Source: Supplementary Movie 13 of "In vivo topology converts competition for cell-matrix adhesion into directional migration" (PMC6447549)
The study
The authors ask how cephalic neural crest (NC) cells of Xenopus laevis integrate the secreted signals Sdf1 and class 3 semaphorins, testing cell-matrix adhesion and Rac1 activity in culture and in embryos.

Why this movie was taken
NC cells injected with a morpholino against Cxcr4 (the Sdf1 receptor) were grafted at stage 18 into control embryos. Left column: Cxcr4MO + CIBN (GFP-tagged membrane anchor). Right column: Cxcr4MO + CIBN + Tiam1 (photoactivatable Rac1 activator, recruited to the membrane by blue light). Whole embryos were lit with a 470 nm LED every 10 min. A title card comes first; the later frame supplied shows four panels, two embryos per column, in greyscale. The bright signal is presumably the fluorescent grafted cells; the channel is not stated. 5X objective, 1 picture per 10 min, 6 h, starting 4 h after the graft. No running clock or scale bar is seen in the frames supplied; the sequence may repeat. Embryo orientation is not labelled.

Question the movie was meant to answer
Does the position or spread of the grafted cells change over time, and does it differ between the two columns?

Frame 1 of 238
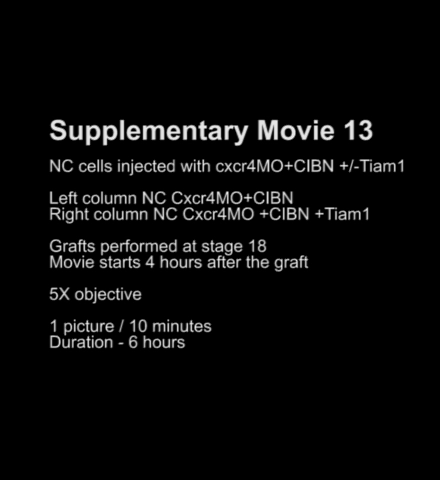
Cephalic neural crest cells form at the border of the neural plate, then leave it and migrate ventrally in streams toward the future face and branchial arches. In Xenopus, earlier work shows that Sdf1, secreted by neighbouring placodes, acts through Cxcr4 to raise Rac1 activity, which drives protrusions and supports adhesion to fibronectin. Class 3 semaphorins from surrounding tissue oppose this by lowering Rac1 activity and adhesion, which helps keep crest out of semaphorin-rich territory.

Here the grafted crest has had Cxcr4 knocked down, so it should read Sdf1 poorly while the control host still presents both signals. CIBN anchors at the membrane; in the second group, blue light should recruit Tiam1, an exchange factor that loads Rac1 with GTP, to that anchor. Because the whole embryo is lit, Rac1 should be activated all around each cell, without directional information. The experiment therefore asks whether restoring Rac1 activity alone lets cells that cannot sense Sdf1 enter the host's migratory routes, or whether they also need Sdf1 as a spatial cue.

No cells are visible yet: this frame is a title card, stating that filming begins 4 h after stage 18 grafting. The grafts' starting position and spread remain unknown.

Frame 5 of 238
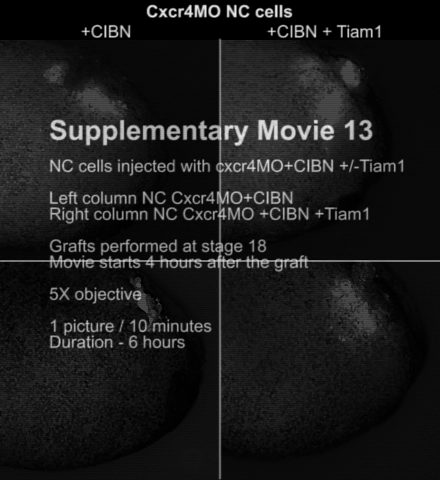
Four hours after grafting, the Cxcr4-depleted crest sits in the four host heads as coherent patches close to the embryo's edge, probably the dorsal side where crest was implanted, with most of the flank free of signal. The picture is only fading in, so its brightening says nothing about the cells; this is the starting state, and no migration can be read yet.

The groups already differ somewhat. Without Tiam1, one host carries a short oblique patch plus a separate small cluster, and the other a narrow, sharp-edged strip along the margin. With Tiam1, the crest forms broader, softer-edged patches reaching further into the flank, one with a compact mass bulging at the margin, perhaps graft tissue that failed to integrate. Soft edges probably mean cells lying beneath host ectoderm. Early Rac1-driven spreading could explain the breadth, but so could graft size, depth or embryo tilt, so each embryo must be judged against its own start.

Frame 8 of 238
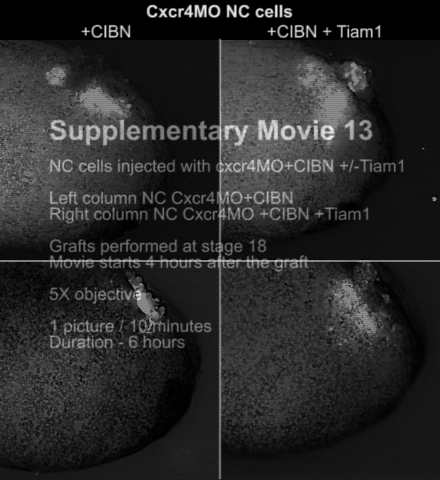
Crest in the upper Tiam1 host is already starting down the side of the head: the patch's ventral end narrows into a short, faint tail along the rear of a smooth bulge, partly hidden by the fading title. The host's skin below hardly shifts, so the lengthening belongs to the crest. Brightening is only the fade-in. If frames map to 10 min pictures, about half an hour has passed, soon after light activation begins, so Rac1-driven protrusion is possible but the cells may have been leaving anyway.

The other three patches keep their position and reach. In the Tiam1 hosts, dark speckles interrupt the patches, supporting the idea that these cells lie under pigmented host ectoderm, where migrating crest normally travels. A few small spots beyond the lower Tiam1 patch may be dispersed cells. The mass bulging from the other Tiam1 host now looks lobed and slightly displaced, probably rounded, poorly attached cells shifting as the wound heals. Rounded clumps also fringe the CIBN-only strip, and a dimmer one sits at the second Tiam1 host's margin, so incomplete graft integration occurs in both groups and is not evidence of Rac1 activation.

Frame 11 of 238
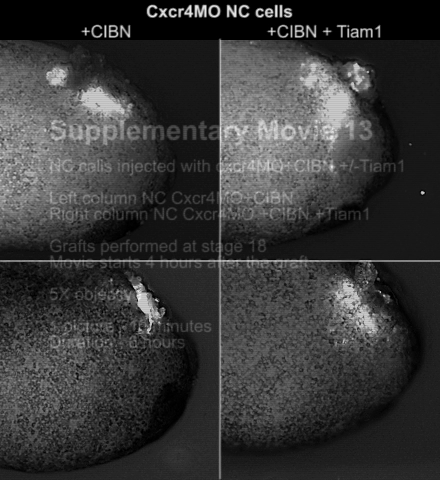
Crest in the upper Tiam1 host keeps extending ventrally: the tail that began to form in the preceding pictures is now clearer, running from the main patch and ending in a small separate spot. This would fit a few leading cells moving along a host route under the ectoderm, with Rac1 supporting their protrusions and grip on matrix. The gain since the last frame is only a single 10 min step and small, and part of the new clarity comes from the title fading.

The other three grafts largely hold their ground. The lower Tiam1 patch keeps its reach with scattered spots at its ventral edge. The CIBN-only strip shows a short prong at its flank-facing end, faintly visible before, so limited extension does not require Tiam1. The upper CIBN-only patch and separate cluster remain compact. Host outlines shift slightly too, but the skin near the tail moves mainly forward, so head movement does not explain the tail's ventral reach. It is still too soon to separate the groups.

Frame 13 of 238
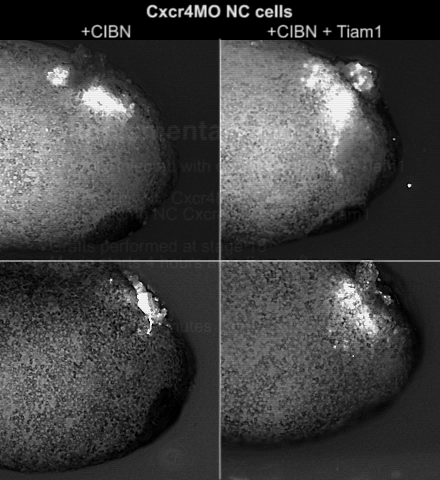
Crest in the upper Tiam1 host now looks more like a real ventral stream: a thin, broken line of cells links the main patch to the outlying spot seen earlier, whose end lies slightly further down the flank. This pattern would fit single-file or loosely connected cells following a shared path, probably beneath the ectoderm, with membrane-recruited Tiam1 supplying the Rac1 activity needed for protrusion and matrix grip. Part of the new continuity comes from the title fading, so the gain in this step is small, but it adds to a steady lengthening over the preceding pictures.

In the lower Tiam1 host, the patch holds its bulk position, but a spot just ventral to its scattered edge now stands out, perhaps one dispersed cell. The CIBN-only grafts show no clear advance: the upper stays compact and the lower prong keeps its length. The contrast fits a Rac1 benefit, but it rests on one clear stream, and the Tiam1 grafts started further out, so it remains provisional.

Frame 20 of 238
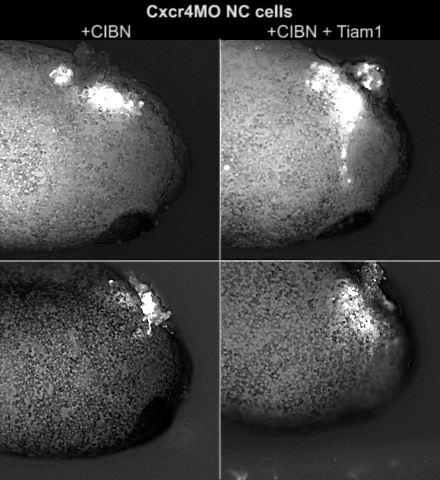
Crest cells in the upper Tiam1 host now form a nearly continuous ventral stream along the rear border of a smooth bulge, probably the developing eye. The dark ventral patch, probably the cement gland, supports a head profile with dorsal crest. More cells fill the tail behind its leading spot, consistent with followers entering one route, while the tip keeps closing on the cement gland, more slowly than at the start. Channelling around the eye suggests host tissues still confine cells with Rac1 activated all around.

The lower Tiam1 graft cannot be read in the same way: its scattered ventral spots fade while that head turns and loses focus, so their loss is not evidence of retreat.

Without Tiam1, the upper patch loosens at its front without moving ventrally. The lower strip grows more ragged at the head's edge, but a few speckled cells now show under the host skin just behind it, so some Cxcr4-depleted cells settle on the flank early, or are uncovered as the wound closes and the head turns.

The bright particle crossing the upper Tiam1 head outpaces the crest and is probably loose surface material, not a migrating cell.

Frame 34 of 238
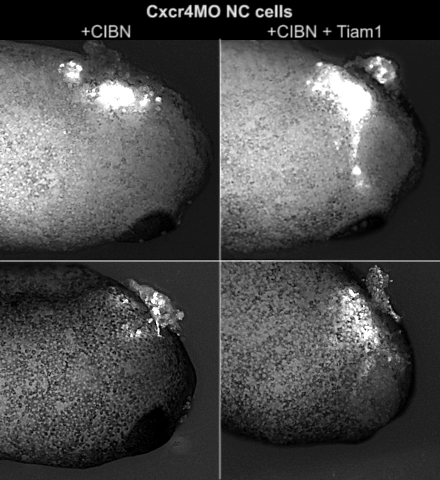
Crest with membrane-recruited Tiam1 now occupies ventral routes in both hosts, although the upper front advances little. In the upper embryo, more cells fill the stream behind the eye: its base thickens and a bright knot gathers just behind the tip, while the tip barely gains on the cement gland. Followers are probably arriving faster than the leaders move. A few faint spots also appear behind the stream; one already moves ventrally alongside it, roughly parallel, so these may be cells on another path and not strays.

In the lower Tiam1 host, a faint streak emerges below the main patch along the rear of the eye bulge as focus returns, and lengthens beyond the host's own shift. A few bright cells also lie at the bulge's front, with scattered spots nearby.

Without Tiam1, the upper graft's few rounded front cells separate as the head elongates, with no ventral gain. The lower one shows two small groups on the flank while its dimmer, rounded bulk sits outside the head's edge, suggesting poor integration. The contrast fits Rac1 supporting adhesion and entry into host-defined paths, but graft integration still differs between embryos.

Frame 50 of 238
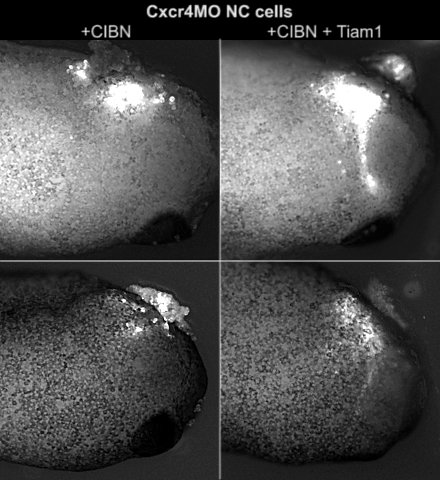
Rac1-activated crest in the upper Tiam1 host is consolidating its ventral stream: trailing cells close the gaps into an almost continuous cord, and the bright knot merges with the faint tip. Once the host's forward shift is discounted, the tip itself gains little, so followers are mostly catching up. The front bends around the ventral rear of the presumed eye, again fitting host-imposed boundaries. Two spots behind the stream advance ventrally alongside it, keeping pace with each other, and a fainter one runs ahead of them to about the stream's tip. They are probably cells on a second, sparser route.

In the lower Tiam1 host, the streak along the rear of the eye reaches clearly further ventrally while the skin beside it stays put, becoming a thin beaded line. Soft focus limits cell-by-cell reading, but this is the same kind of stream as in the other Tiam1 host.

Without Tiam1, the upper graft moves forward with its host and its rounded front cells gain no ground. The lower one's bulk stays outside the head's edge, while its lower flank group gathers into a brighter cluster without visible ventral travel. This strengthens the contrast, still with two embryos per group.

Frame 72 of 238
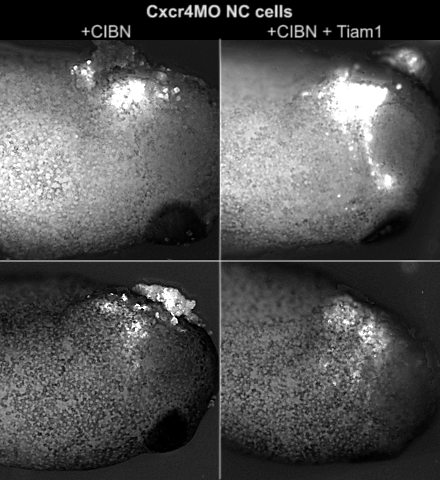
Rac1-activated crest is now filling a second ventral route. In the upper Tiam1 host, the outlying cells behind the eye stream keep travelling ventrally, well beyond the host's own shift and now past the level of the first stream's tip, while new cells leave the patch's rear underside behind them in a sparse file. The eye stream thins into a beaded line as its tip swells and bends beneath the eye without ventral gain. In the paper's normal grafts the stream beside the eye takes the same shape, thin above and swollen below, and a second stream follows behind, so these cells seem to use ordinary host paths, though far fewer of them. A few cells also spread dorsally and rearward.

In the lower Tiam1 host, the beaded eye streak runs far down the rear of the eye, then dims, probably as the head turns. The patch separates into lobes, and cells descend behind the streak with a gap between the two, resembling the same pair of routes.

Without Tiam1, the upper graft stays compact, but the lower forms two distinct clusters on the flank, one with a faint ventral trail. Cxcr4-depleted cells can therefore disperse modestly, so the contrast is one of degree.

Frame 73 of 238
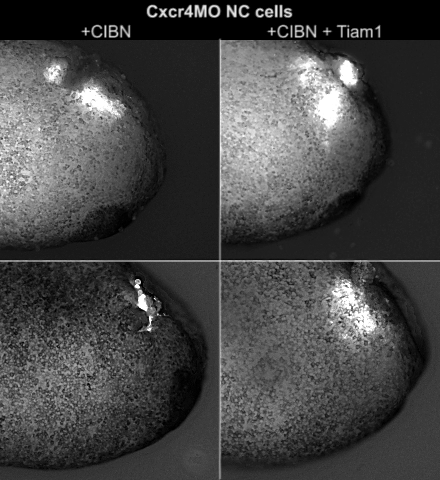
The crest has not retreated. All four hosts return at once to their opening shapes and graft layouts, so the recording is restarting and this step reports no cell behaviour.

It does allow a start-to-end comparison at full brightness. Over the roughly 6 h, the hosts' heads extended and an eye bulge emerged. In the upper Tiam1 host, a short dorsal patch gave rise to a stream around the eye and scattered cells nearly level with the cement gland. The lower Tiam1 patch sent a thin streak down the rear of the eye, then split into lobes with cells descending behind it. Without Tiam1, the upper graft sent no ventral stream, and the lower formed flank clusters with a short trail, with much of its tissue ending outside the head. This fits restored Rac1 activity partly bypassing the lost Sdf1 signal while host tissues still define paths, though unequal grafts and only two embryos per group limit the conclusion.

A faint spot already sits below the upper Tiam1 patch, so its first cells may have been leaving before filming began; most of the stream's length was still to come.

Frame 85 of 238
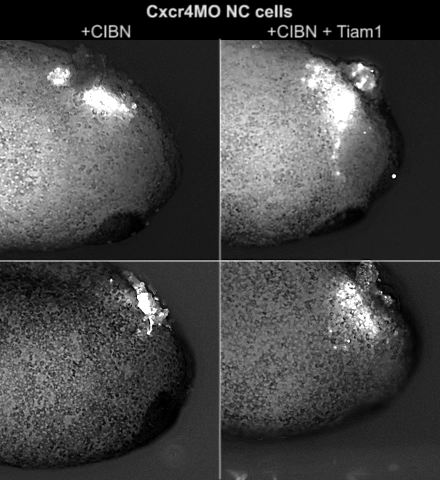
Rac1-activated crest leaves the patch in an early burst. The recording is replaying the same embryos, so this adds no independent evidence, but without the fade-in the first hour or so can be read clearly. In the upper Tiam1 host, the short tail lengthens along the rear of the emerging eye so fast that the gap between its tip and the cement gland shrinks by about a third in the first 20 min, and by over two fifths within the hour. The later gain is slower, and the stream behind the tip becomes more distinctly beaded. Leaders probably enter a permissive path quickly, and then slow at a host boundary or as the eye enlarges. The extension exceeds the host's shift.

The lower Tiam1 patch gains a few distinct ventral spots, modest dispersal blurred by head turning.

Without Tiam1, the upper graft moves with its elongating host, loosening only at its front. The lower one grows lumpier at the head's edge and its flank-facing prong barely advances, but speckled cells begin to show under the host skin behind it. The ventral stream is therefore an early difference, consistent with Rac1 aiding entry into the route, while some flank settling occurs without it.

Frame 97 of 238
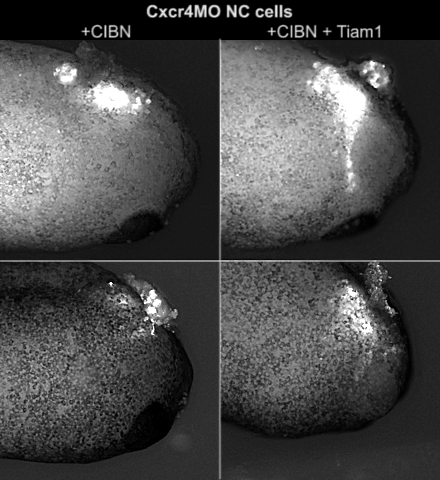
Rac1-activated crest in the upper Tiam1 host shifts from pioneering to filling its route. A lone leading spot first runs ahead of a sparse line. The knots behind it then close up, and by the end leader and followers form one compact tip on a nearly unbroken cord with a thicker base. The tip still gains on the cement gland beyond the host's shift, closing roughly another fifth of the remaining distance, so it has slowed but not stopped. The cord keeps to the eye's rear border, which suggests host tissue or cell contacts guide cells whose Rac1 activation carries no direction. At the end a faint spot appears behind the cord, possibly a cell on another path.

In the lower Tiam1 host, the head reorients and refocuses midway. Faint cells then appear along both the front and rear of the eye bulge, probably splitting around it, though the improved view may reveal earlier movement.

Without Tiam1, the upper graft's front cells separate forward, not ventrally, and go no faster than the host's stretching skin. The lower graft's bulk rounds up at the head's edge, while small groups of cells stay on the flank, consistent with weak adhesion or poor healing of the rest.

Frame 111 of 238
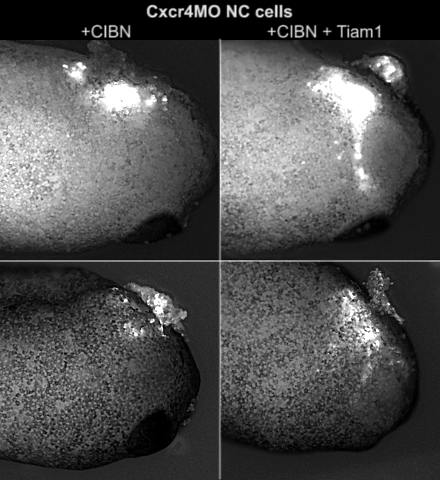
Rac1-activated crest in the upper Tiam1 host is now feeding its first stream from behind while opening a second. A bright knot of cells travels along the rear of the eye and nearly closes on the tip, and another takes its place behind. The tip itself only follows the host's forward growth, holding its distance from the cement gland. This fits followers using an established route while leaders meet a boundary or weaker traction.

Behind the stream, a lone faint spot moves steadily ventrally, well beyond the host's shift, and two brighter spots follow it at a similar pace. All keep a gap from the first cord, so they are probably cells on a separate path. In the lower Tiam1 host, the streak behind the eye lengthens and grows clearer and a few spots appear behind the patch, suggesting dispersal by a similar route.

Without Tiam1, the upper graft's front cells separate as the head elongates, gaining no ventral ground. The lower graft's flank cells gather into a distinct cluster, separate from the external bulk, so some cells do settle on the flank, although head turning may exaggerate the gap.

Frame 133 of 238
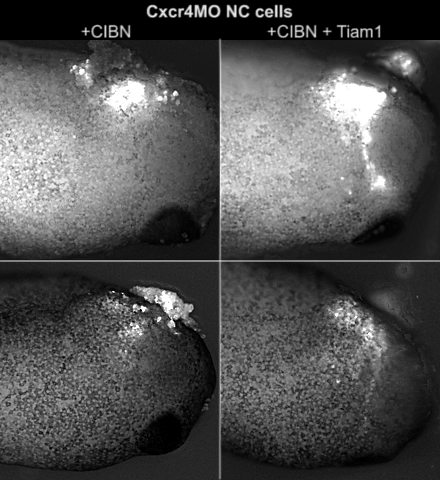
Rac1-activated crest in the upper Tiam1 host now advances mainly along the sparse second route. The two outlying cells behind the eye stream move steadily ventrally as a pair, from well above the stream's tip to about its level, behind a fainter cell that has already passed it, while the tip stays nearly fixed relative to the cement gland. New faint cells leave the patch's rear underside behind them. The eye stream thins as knots merge into a swollen tip bending beneath the eye. The paper's normal grafts reshape in the same way, so this is probably the usual course of that stream and not a supply failure caused by the treatment. Rounded cells also loosen dorsally and rearward, and one leaves forward, as might happen if Rac1 gives motility without direction.

In the lower Tiam1 host, the eye streak reaches far ventrally as a beaded line while the skin beside it hardly moves, then breaks into faint spots; head turning and defocus limit this reading.

Without Tiam1, the upper graft remains compact, while the lower spreads into two flank clusters with a slight ventral trail. This replays embryos already seen, adding detail but no new ones.

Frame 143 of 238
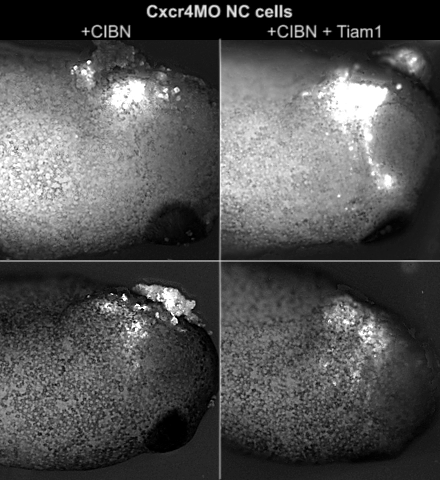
Rac1-activated crest in the upper Tiam1 host is committing more cells to the second route. The clearer of the two outlying cells keeps a steady pace, descends past the level of the eye stream's tip and diverges rearward from it as the head moves forward; its partner dims against the dark ventral skin and can no longer be told from spots ahead of it. Behind them, several new cells leave the patch's rear underside and line up in a sparse file. The eye stream thins to separate beads while its tip gains no ventral ground, so the patch still releases cells, but now visibly along another path, probably the next crest stream back: Xenopus crest forms mandibular, hyoid and branchial streams [PMC6453020]. Other cells extend rearward along the dorsal side, showing that not all movement is ventral.

In the lower Tiam1 host, the patch divides into two lobes and more cells descend behind the eye, leaving a gap from the dimming eye streak, so a second path may be opening here too.

Without Tiam1, the upper graft stays compact. The lower one's flank clusters become more distinct, with a short trail down the flank, so Cxcr4-depleted cells disperse modestly without Rac1 activation.

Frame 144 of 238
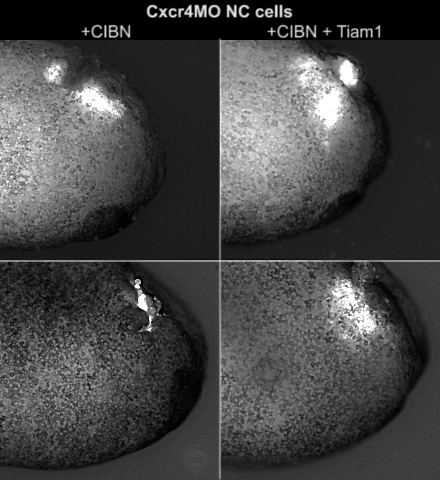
The crest does not retract: all four hosts jump back to their opening shapes and graft layouts, so the recording is starting again and this step shows no migration.

Comparing the two ends does help separate poor healing from poor motility. The upper CIBN-only graft begins as a patch largely embedded in the flank, yet ends compact with only forward shedding, so failed integration alone is unlikely to explain its lack of ventral movement. The upper Tiam1 host carries a loose mass at its margin from start to end, yet its embedded crest still builds a stream behind the eye and sends cells toward the cement gland. That fits Rac1 activity restoring traction and route entry without Sdf1 sensing. The lower CIBN-only graft stays ambiguous, since it begins in an open-looking wound and much of it ends outside the head. A further replay would add no independent embryos.

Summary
Cephalic crest normally gains Rac1 activity and matrix adhesion from placodal Sdf1 acting through Cxcr4 [PMC7723832], while semaphorins lower Rac1 activity [PMC8714065]. Here Cxcr4-depleted crest entered control hosts; in one group, blue light should recruit Tiam1 to the membrane and activate Rac1 without direction. The same 6 h sequence plays three times, so times count from filming onset, about 5 min per frame.

At 0 h, all grafts lay as dorsal patches. The upper Tiam1 graft sent a thin line ventrally along the rear of the presumed eye within 20–30 min. By 2 h the gap between its tip and the cement gland had more than halved, and it then stayed constant while followers filled the line. From about 2 h, sparse cells descended a second route behind it, and the first tip later swelled beneath the eye. The lower Tiam1 graft sent a faint beaded streak down the rear of its eye from about 2 to 4.5 h, then split into lobes with cells descending behind it. Without Tiam1, the upper graft stayed compact, its front cells carried forward with the stretching head. The lower one left much tissue outside the head, but flank cells appeared by about 1 h, formed two clusters by about 3 h, and gave a short ventral trail in the last hour or so.

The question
Yes for change, partly for the difference. Grafted cells change position and spread, and both Tiam1 hosts build a ventral stream along the eye (upper: frames 85, 97, 133 and 143; lower: 111, 123 and 129), which neither CIBN-only graft matches. The upper CIBN-only graft sends no stream; the lower disperses less far and mostly late. Defocus and head turning make the lower Tiam1 streak less certain. This fits Rac1 activation partly replacing lost Sdf1 signalling, but the movie shows neither Rac1 activity nor adhesion. Two embryos per group, unequal grafts and no unlit Tiam1 control prevent a firm conclusion. The paper's Movie 1 shows normal crest: in a control host the eye stream is already broad at filming onset and three dense streams stand by the end, so the Tiam1 streams look thin and incomplete beside it, with different labelling limiting the comparison. Replays add no embryos.

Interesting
First, the upper Tiam1 stream makes about a third of the approach to the cement gland in the first 20 min, stops gaining after 2 h, then fills from behind. Normal grafts show the same thin neck and swollen front beneath the eye, so the plateau may simply be the usual end of that route. The pattern is fairly sure in this embryo, its cause is not. Tracking nuclei relative to eye landmarks, and delaying illumination, would test this.

Second, Tiam1 cells keep to the eye's rear border and a second route behind it, although light should activate Rac1 all around them. These match normal stream positions, probably the mandibular and the next stream back. Placodes and other tissues are thought to form corridors that confine crest, reinforced by semaphorins [PMC7723832]. I am moderately confident of the routes, less of the guidance. Grafting into semaphorin-depleted or eye-ablated hosts would separate these.

Third, some Cxcr4-depleted cells without Tiam1 settle on the flank, starting early, and a few later trail ventrally. This could reflect residual Cxcr4, Sdf1-independent motility, or cells uncovered as the wound heals and the head turns. Confidence is low, with one poorly integrated graft. Testing a Cxcr4 null, more grafts and three-dimensional tracking would help.

